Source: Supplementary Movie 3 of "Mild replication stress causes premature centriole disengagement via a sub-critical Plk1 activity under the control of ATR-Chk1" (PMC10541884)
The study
The authors use untransformed human retinal pigment epithelial cells (hTERT-RPE1) to study how mild DNA replication stress, caused by a low dose of the DNA polymerase inhibitor Aphidicolin, relates to the centrosome cycle and to cell division. They combine it with inhibitors of cell-cycle and DNA damage response kinases.

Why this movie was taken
It shows cells treated with a Wee1 inhibitor alone (Wee1i-1, PD0166285, 0.5 µM), without Aphidicolin. Wee1 is a kinase that restrains entry into mitosis by phosphorylating Cdk1. The cells stably express EB3-GFP (green, used as the mitotic spindle marker) and H2B-mCherry (red, DNA). Single panel, live wide-field fluorescence with a 60x oil objective; z-slices were taken 2 µm apart, but how they are displayed is not stated. One frame every 3 min, 34 frames; the printed clock (hours:minutes) runs from 00:00 to 01:39. Scale bar 5 µm.

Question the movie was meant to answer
With Wee1 inhibited and no Aphidicolin, what do the spindle and the DNA look like over time as a cell goes through division?

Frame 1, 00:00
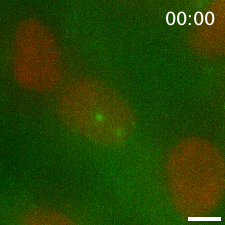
These RPE1 cells are about to reveal how the centrosome cycle and the chromosome cycle are kept in step when one brake on mitosis is removed. Normally a cell duplicates its centrosome during S phase; in G2 the two centrosomes recruit γ-tubulin, nucleate more microtubules and move apart along the nuclear envelope to become the spindle poles. Wee1 holds Cdk1 inactive by phosphorylating it until the cell is ready, and Cdk1–cyclin B then drives chromatin condensation, envelope breakdown and spindle assembly. PD0166285 removes that restraint, so cells may enter mitosis early. EB3-GFP binds growing microtubule plus ends, so it reports where microtubules are polymerising, while H2B-mCherry reports chromatin.

The central cell is probably in late G2, or at the very start of prophase. Its H2B still fills a smooth, oval nucleus without visible condensed threads, yet EB3 concentrates at two foci over the nucleus, roughly 4 µm apart, most likely centrosomes that have already separated. One focus is brighter, which could mean stronger microtubule nucleation there or simply that the other lies out of focus. The neighbouring nuclei are also smooth and show no clear foci, consistent with interphase. A single frame cannot show whether Wee1 inhibition has advanced this cell's timing.

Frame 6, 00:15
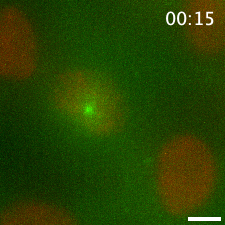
The central cell is probably building up a centrosome for mitosis. Its main EB3 focus grows from a faint dot into a brighter, broader aster by 00:09, and despite a dip at 00:12 it is strongest at 00:15, so more microtubules are probably growing from it. In other cells, Plk1 and Cdk1 activity in late G2 and prophase enlarges the pericentriolar material, which recruits more γ-tubulin; that would fit here, though a centrosome moving into focus would also brighten.

My earlier reading of two separated centrosomes is now less secure, because the weaker focus is gone by 00:03. The pair may have come back together, since separation in G2 is reversible in human cells (PMC7262599), or one may have left the focal plane.

H2B stays smooth until 00:12, then turns patchier at 00:15, with paler chromatin in a band beneath the aster. Chromosomes are probably beginning to condense, or the growing microtubules are pressing on the nucleus; no separate threads are resolved. The nuclear edge has also softened while a neighbour's has not, with a broader EB3 haze around it, so the cell may be starting to round up. Envelope breakdown cannot be claimed yet.

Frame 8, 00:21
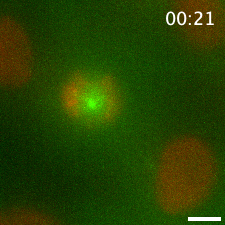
The central cell has probably entered prometaphase: its nuclear envelope most likely broke down between 00:15 and 00:18. In that one step the H2B oval gives way to separate, denser masses on either side of the EB3 aster, which now occupies a space that chromatin had filled. Envelope breakdown would let centrosomal microtubules reach the chromosomes and push or gather them, while releasing tubulin-binding and nucleating factors that favour growth; the aster's broad halo of plus ends, now about 4–5 µm across, fits that.

By 00:21 the chromatin has drawn into an incomplete ring roughly 9 µm wide around the aster. In RPE1 cells, a chromosome ring around the young spindle is a normal prometaphase stage. Here, however, only one pole is visible. Either the centrosomes have not yet separated, giving a temporarily monopolar array, or the spindle stands on end with its second pole out of focus. The neighbours remain in interphase.

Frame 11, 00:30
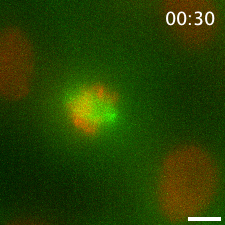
The central cell now appears to have a bipolar spindle. Until 00:27 its bright EB3 pole lies inside the chromosome ring, drifting toward one edge while EB3 signal fills much of the ring, as expected if spindle microtubules are multiplying. By 00:30 that pole sits at the rim of the chromatin, with a fainter, diffuse EB3 cap about 7 µm away on the opposite side and H2B massed between them, roughly across the new axis.

The rapid final step favours my earlier idea of a spindle standing on end: it is probably tilting toward the plane of the cell layer, so the ring is now seen more from the side. In other adherent cells, dynein at the cortex pulls on astral microtubules to align the spindle with the substrate. Late centrosome separation by kinesin-5 could also contribute. Chromosome clumps still project unevenly, so kinetochore attachment and congression are probably unfinished: this is prometaphase, not yet a tight metaphase plate.

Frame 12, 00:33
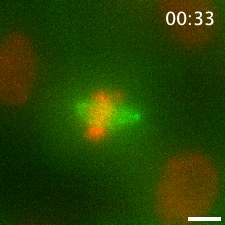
The central cell is assembling a metaphase plate on a clearly bipolar spindle, about 15–18 min after the probable envelope breakdown. Within 3 min its H2B mass narrows from a broad, partly open ring into a band about 4 µm wide and 8 µm long, lying across the spindle axis. EB3 now fills a wedge tapering from the chromatin to a focused pole, with a shorter, dimmer half-spindle opposite. The visible pole-to-pole distance grows from about 7 to 9 µm.

So fast a change supports the tilting spindle: rotation into the focal plane would turn the ring edge-on and lengthen the projected axis together. Kinesin-5 sliding and chromosome congression by kinetochore motors and microtubule dynamics probably add to it. The dimmer pole is probably still deeper, which could also explain the unequal halves.

One H2B clump protrudes toward the brighter pole, so alignment looks incomplete: late prometaphase, with the spindle checkpoint probably still active.

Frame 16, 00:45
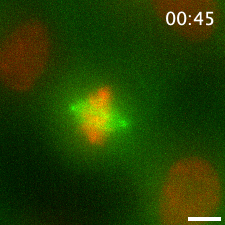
The central cell has reached metaphase, or is very close to it. The H2B clump that lagged toward one pole merges with the main chromatin by 00:39, and by 00:42 the chromosomes form a compact plate about 9 µm long, midway between the poles. The second EB3 pole sharpens by 00:39 to match the first, which strengthens the idea that a tilted spindle settled into the cell plane, and suggests the unequal halves were mostly a matter of depth.

Pole-to-pole distance then holds at roughly 8–8.5 µm, as expected when kinesin-5 sliding is balanced by inward forces while microtubules keep turning over. From 00:42 to 00:45 spindle and plate turn together by about 10°, probably through dynein pulling on astral microtubules. The plate looks broader at 00:45, perhaps from this turning or from chromosome oscillation.

No sisters have separated about 27–30 min after the probable envelope breakdown, so the checkpoint may still be active, or recently satisfied. Despite Wee1 inhibition, this spindle looks bipolar and ordered.

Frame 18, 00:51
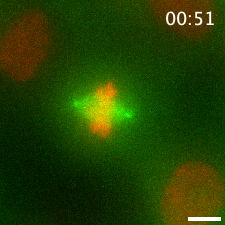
The central cell is holding in metaphase, with the spindle at steady length and sister chromatids still together. The poles stay about 8–8.5 µm apart while EB3 continues to mark the poles and both half-spindles, so microtubules are still polymerising without lengthening the spindle. In other metaphase cells, growth at plus ends near kinetochores is matched by depolymerisation at the poles, and probably here too.

The H2B plate tightens at 00:48 and is broader and more ragged at 00:51. The broadening I noted earlier was therefore a passing fluctuation, from chromosome oscillation or slight tilt, and not the start of separation.

The whole spindle has moved about 1 µm, perhaps under cortical dynein pulling or as the cell shifts; neighbouring nuclei move in different directions, so stage drift alone cannot explain it.

With no anaphase 33–36 min after probable envelope breakdown, APC/C–Cdc20 has probably not yet cleaved cohesin through separase. A few unstable attachments could keep the checkpoint on, but the frames cannot show them or tie the wait to Wee1 inhibition.

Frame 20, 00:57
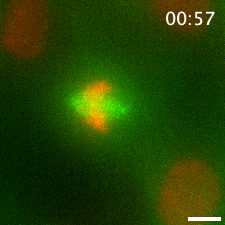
The central cell is still held before anaphase, but its metaphase plate is less settled than I described. H2B spreads into uneven limbs at 00:54, then forms a chevron at 00:57, its middle bowed toward one pole and its ends trailing toward the other. The chromatin stays one connected mass, so sister sets have not visibly separated.

The spindle has probably tilted again: both EB3 poles blur by 00:57, and their projected distance shortens from about 8.1 to 7.1 µm, so a plate or ring seen obliquely could look bent. Alternatively, unequal kinetochore forces may be displacing central and peripheral chromosomes differently. The frames cannot separate these, and neither requires lost cohesion.

About 39–42 min have passed since probable envelope breakdown, whereas a DMSO-treated cell filmed in the same study went from breakdown to anaphase in about 18–24 min. Unstable attachments may be sustaining the checkpoint, but imaging stress or normal variation could also delay one cell, so Wee1 inhibition cannot be blamed from this alone.

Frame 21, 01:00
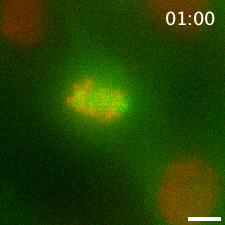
The central cell has probably just begun anaphase. Within 3 min its H2B goes from a bent band about 4 µm thick to a box about 8–9 µm long along the spindle axis, with denser chromatin toward each end, a paler centre filled with EB3, and less extent across the axis (about 7 to 5 µm). This is what two sister sets would look like as they are drawn toward opposite poles. Separase would have cut cohesin after APC/C–Cdc20 activation, letting shortening kinetochore fibres pull the sets apart.

A spindle tipping steeply onto its end is less likely, because the EB3 array keeps its projected length of nearly 9 µm while the chromatin spreads along it. Its polar foci fade, however, so microtubule growth may be shifting away from the poles, or the poles may have left focus as some tilt persists.

No clear gap divides the sets, and H2B remains continuous along one side. Trailing chromosome arms or an oblique view could explain that. Chromosomes scattering from a failing plate would also fit, though they need not gather at both ends. If this is anaphase, it began about 39–45 min after probable envelope breakdown.

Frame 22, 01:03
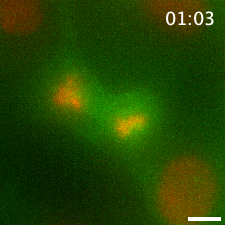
The central cell is now clearly in anaphase: its chromatids have split into two compact H2B masses about 10 µm apart, with EB3 spread through the gap. APC/C–Cdc20 has therefore probably been released from the checkpoint, so that separase cleaved cohesin. Shortening kinetochore fibres would pull the sets poleward while antiparallel microtubules slide the half-spindles apart. The diffuse EB3 between them fits growing central-spindle microtubules, although no sharp midzone or poles are resolved.

The speed is ordinary: in a DMSO-treated cell from the same study, the sets stood about 9 µm apart one 3-min frame after an intact plate. The division axis also turns, and EB3 in the cytoplasm, which was one oval before, now outlines an elongated cell with a notch on one flank between the two sets. Furrowing may therefore be starting.

No H2B bridge or lagging chromosome is visible, though a faint or out-of-focus one could be missed. The cell can evidently trigger anaphase with Wee1 inhibited, as expected if cyclin B destruction lowers Cdk1 activity.

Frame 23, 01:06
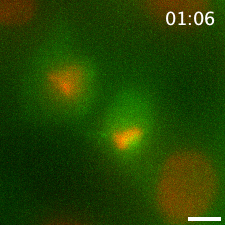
The central cell is in late anaphase and its cytoplasm is being divided. Its H2B masses move from about 10 to 12.3 µm apart, or roughly 0.8 µm/min in projection, much slower than the initial split. Such slowing would fit chromatids nearing their poles, with spindle elongation (anaphase B) probably providing most of the remaining movement.

Cytoplasmic EB3 now outlines two lobes, one around each chromatin mass, with a dark cleft where it was continuous 3 min ago. Because the lobes are rounded and the notch lay in the same place, this is best read as a furrow that has ingressed far. In other cells, the central spindle and its centralspindlin–Ect2 complex activate RhoA, and so actomyosin, at the equator. A faint EB3 streak projects from one lobe toward the cleft, off the line between the chromatin masses, and could be a bundle of central-spindle microtubules. Without a membrane marker, complete closure cannot be judged.

The sharper mass holds EB3 in its poleward hollow, probably marking the centrosome it has drawn around. The division axis also turns about 15°, perhaps through astral pulling. No H2B bridge is visible, though the other mass is blurred, probably out of focus.

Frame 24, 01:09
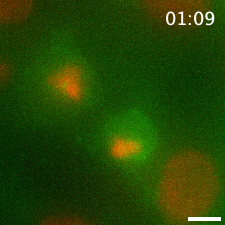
The central cell is moving from late anaphase toward telophase, with most of its chromosome movement now finished and its two halves rounded apart. Its H2B masses drift only from about 12.3 to 13 µm apart, roughly 0.2–0.3 µm/min, as expected once chromatids have reached their poles and spindle elongation is running down. The mass that was blurred is now sharper and shows a compact wedge, so its earlier haziness was largely a matter of focus. No H2B bridge or stray fragment is visible between the two sets, and neither mass has swollen, so decondensation has not visibly begun.

The cleft in cytoplasmic EB3 persists and is wider than at 01:06, with a nearly round lobe around each chromatin set. This supports a deeply ingressed furrow. A thin bridge may still join the halves, but no midbody is resolved.

A small EB3 focus now lies over the re-sharpened chromatin mass, and in the other half EB3 is strongest on the side away from the sister. Both are probably centrosomes that still nucleate microtubules after the spindle has done its work.

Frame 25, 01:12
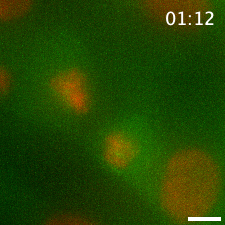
The daughter chromatin sets have stopped separating and now lie closer together, so spindle elongation has probably ended and the cell is entering telophase. The H2B masses go from about 13 to 11.4 µm apart. As spindles disassemble and daughters re-spread in other adherent cells, chromatin often relaxes back toward the division site, and a DMSO-treated cell in the same study shows a similar small recoil; a tilted division axis would also shorten the projected distance.

Both H2B masses enlarge in the same step. One lengthens from about 5.6 to 7.2 µm, and the other changes from a compact wedge to a dimmer, rounder patch about 5 µm across, while their total H2B signal hardly changes. The chromatin is therefore spreading out, most simply as it starts to decondense, although a curved chromatin disc turning face-on could add to the change in the rounder mass. A small EB3 focus lies over each mass, probably the daughters' centrosomes.

The dark cleft still separates the two EB3-filled halves. EB3 around the rounder mass becomes dimmer and more diffuse and extends away from its sister, as if that daughter is flattening and re-spreading. No midbody is resolved.

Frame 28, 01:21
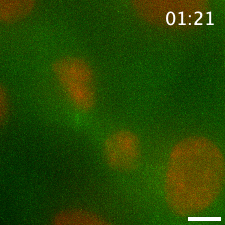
The two daughter cells are rebuilding nuclei, so this is now telophase. Both H2B masses lose their dense, ragged look and become larger, dimmer and smoother in small steps: one lengthens from about 7 to 9 µm, while the rounder one grows from about 5 to nearly 6 µm. Because both keep swelling steadily, decondensation is now well supported. With Cdk1 activity low, phosphatases would let chromatin relax and a nuclear envelope re-form and import proteins, though no envelope is labelled here. The nuclei stay about 12 µm apart, consistent with spindle elongation having ended, and no micronucleus is visible.

One daughter's EB3 focus appears to travel. It lay over the chromatin mass at 01:12, is faint and shifted toward the sister at 01:15, and by 01:18 sits at the sister-facing end of the elongated nucleus, about 5 µm from the nuclear centre, where it brightens at 01:21. A centrosome moving along the nucleus toward the bridge is therefore the likelier reading; in other epithelial cells centrioles often move that way, though reaching the bridge is occasional and depends on the cell line (PMC2893098). A faint EB3 band leads on toward the sister and could be bridge microtubules. Because the focus is weak at 01:15, a new array forming at the bridge cannot be excluded. No midbody is resolved.

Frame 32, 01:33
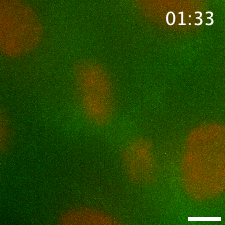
The daughter cells are probably moving from telophase toward early G1, their chromatin still relaxing as the last mitotic microtubule arrays fade. Both nuclei have become smoother and dimmer in H2B and slightly longer, the elongated one about 10 µm and the rounder one nearly 7 µm, yet both remain much smaller than neighbouring interphase nuclei. In other cells, nuclear import through the new envelope drives further growth. Their edges have also blurred while the nearest neighbour stays sharp, so defocus probably adds to the dimming.

The EB3 focus beside the elongated nucleus persists at 01:24, loosens at 01:27 and is gone by 01:33, leaving a diffuse haze between the daughters. Bridge microtubules or a centrosome's aster may be dispersing as nucleation falls, or may have left focus.

The nuclei stay about 12 µm apart while shifting together by roughly 3 µm. Neighbours move partly the same way but not uniformly, suggesting motion of the cell layer, perhaps with stage drift. Abscission cannot be judged, and no micronucleus is visible.

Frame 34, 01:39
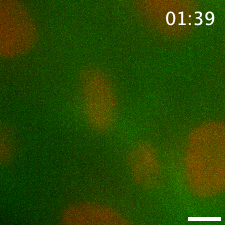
The daughter cells are settling toward early G1, with chromatin relaxation probably slowing. Their nuclei keep nearly the same size, about 10 and 7 µm long, while the small brighter H2B patches at 01:33 fade into a more even signal. This fits continued decondensation, though blurred edges and bleaching could also smooth it. Without a marker for the envelope or nuclear import, G1 entry remains inferred.

EB3 forms no new focus and leaves only a weak haze between the daughters, as expected once the mitotic arrays have dispersed. The nuclei stay about 12 µm apart and shift together by about 1 µm. Neighbouring nuclei move in different directions, which favours cell-layer motion over the stage drift I allowed for at 01:33.

With Wee1 inhibited and no Aphidicolin, this cell therefore formed a bipolar spindle, aligned its chromosomes and separated them into two unequal-looking nuclei without a visible bridge or micronucleus. The inequality may reflect orientation. One cell without an untreated control cannot show whether its mitosis began early or was prolonged by the inhibitor.

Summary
Cdk1–cyclin B drives an RPE1 cell into mitosis, its centrosomes and motors build a bipolar spindle, and APC/C then lets sister chromatids part; Wee1 normally delays the first step. With Wee1 inhibited, the central cell begins with smooth chromatin and one or two EB3 foci (00:00). One focus grows into an aster by 00:15, when chromatin first turns patchy, and the nuclear envelope probably breaks down between 00:15 and 00:18. Chromosomes ring the aster by 00:21, with only one pole visible. A second pole appears at 00:30, probably as a standing spindle tilts into the cell plane, and a plate forms between 00:33 and 00:45. The spindle holds about 8 µm long until the plate bends at 00:54–00:57. At 01:00 chromatin stretches along a spindle of unchanged length, probably early anaphase, and two separate sets are clear at 01:03. They reach about 13 µm apart by 01:09, then relax to about 12 µm. From 01:06 a dark cleft divides cytoplasmic EB3 into two rounded halves, so the furrow has probably ingressed deeply; the bridge and abscission are not resolved. Daughter nuclei swell, smooth and lose condensed texture through 01:39, while EB3 disperses.

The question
The movie largely answers it for one cell. EB3 shows a single-pole array within a chromosome ring (00:21), then a bipolar spindle (00:30–00:33) that focuses at both poles (00:39–00:45). H2B shows congression to a plate (00:42–00:48), a less regular plate (00:54–00:57), separation (01:00–01:09) and two re-forming nuclei (01:21–01:39). No extra pole, bridge, lagging chromosome or micronucleus is visible, whereas the study's Aphidicolin movie shows a cell with several separate EB3 foci, so extra poles in focus should be detectable. Focus limits the account: the second pole's early position and the midzone are poorly resolved. The study's DMSO movie shows the same order of events, but one cell of each cannot show whether Wee1 inhibition advanced mitotic entry or altered its duration.

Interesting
The second pole appears late. In the DMSO cell, two bright centrosomes stand well apart, across the nucleus, before envelope breakdown; here two foci may have been present at 00:00, but only one is visible at breakdown. The centrosomes could have re-approached and separated late, or the spindle stood on end. I favour the latter, with moderate confidence. Pericentrin labelling with finer z-stacks would distinguish them.

Anaphase comes about 39–45 min after probable envelope breakdown, after the plate has become irregular, against about 18–24 min in the DMSO cell. Unstable attachments could have prolonged checkpoint signalling; tilt, phototoxicity or normal variation could also contribute. Confidence that the inhibitor is responsible is low. Many treated and control cells, with Mad2 and kinetochore markers and brief Mps1 inhibition, would test it.

The daughter nuclei look unequal, about 10 and 7 µm long, while the DMSO daughters become nearly equal in area. Orientation, focus or unequal segregation could explain this; confidence is low. Nuclear volumes and chromosome counts would test it. An EB3 focus also appears to move from over the longer nucleus to its sister-facing end between 01:12 and 01:18, more like a travelling centrosome than bridge microtubules, with low to moderate confidence; centrin and midbody markers would decide.

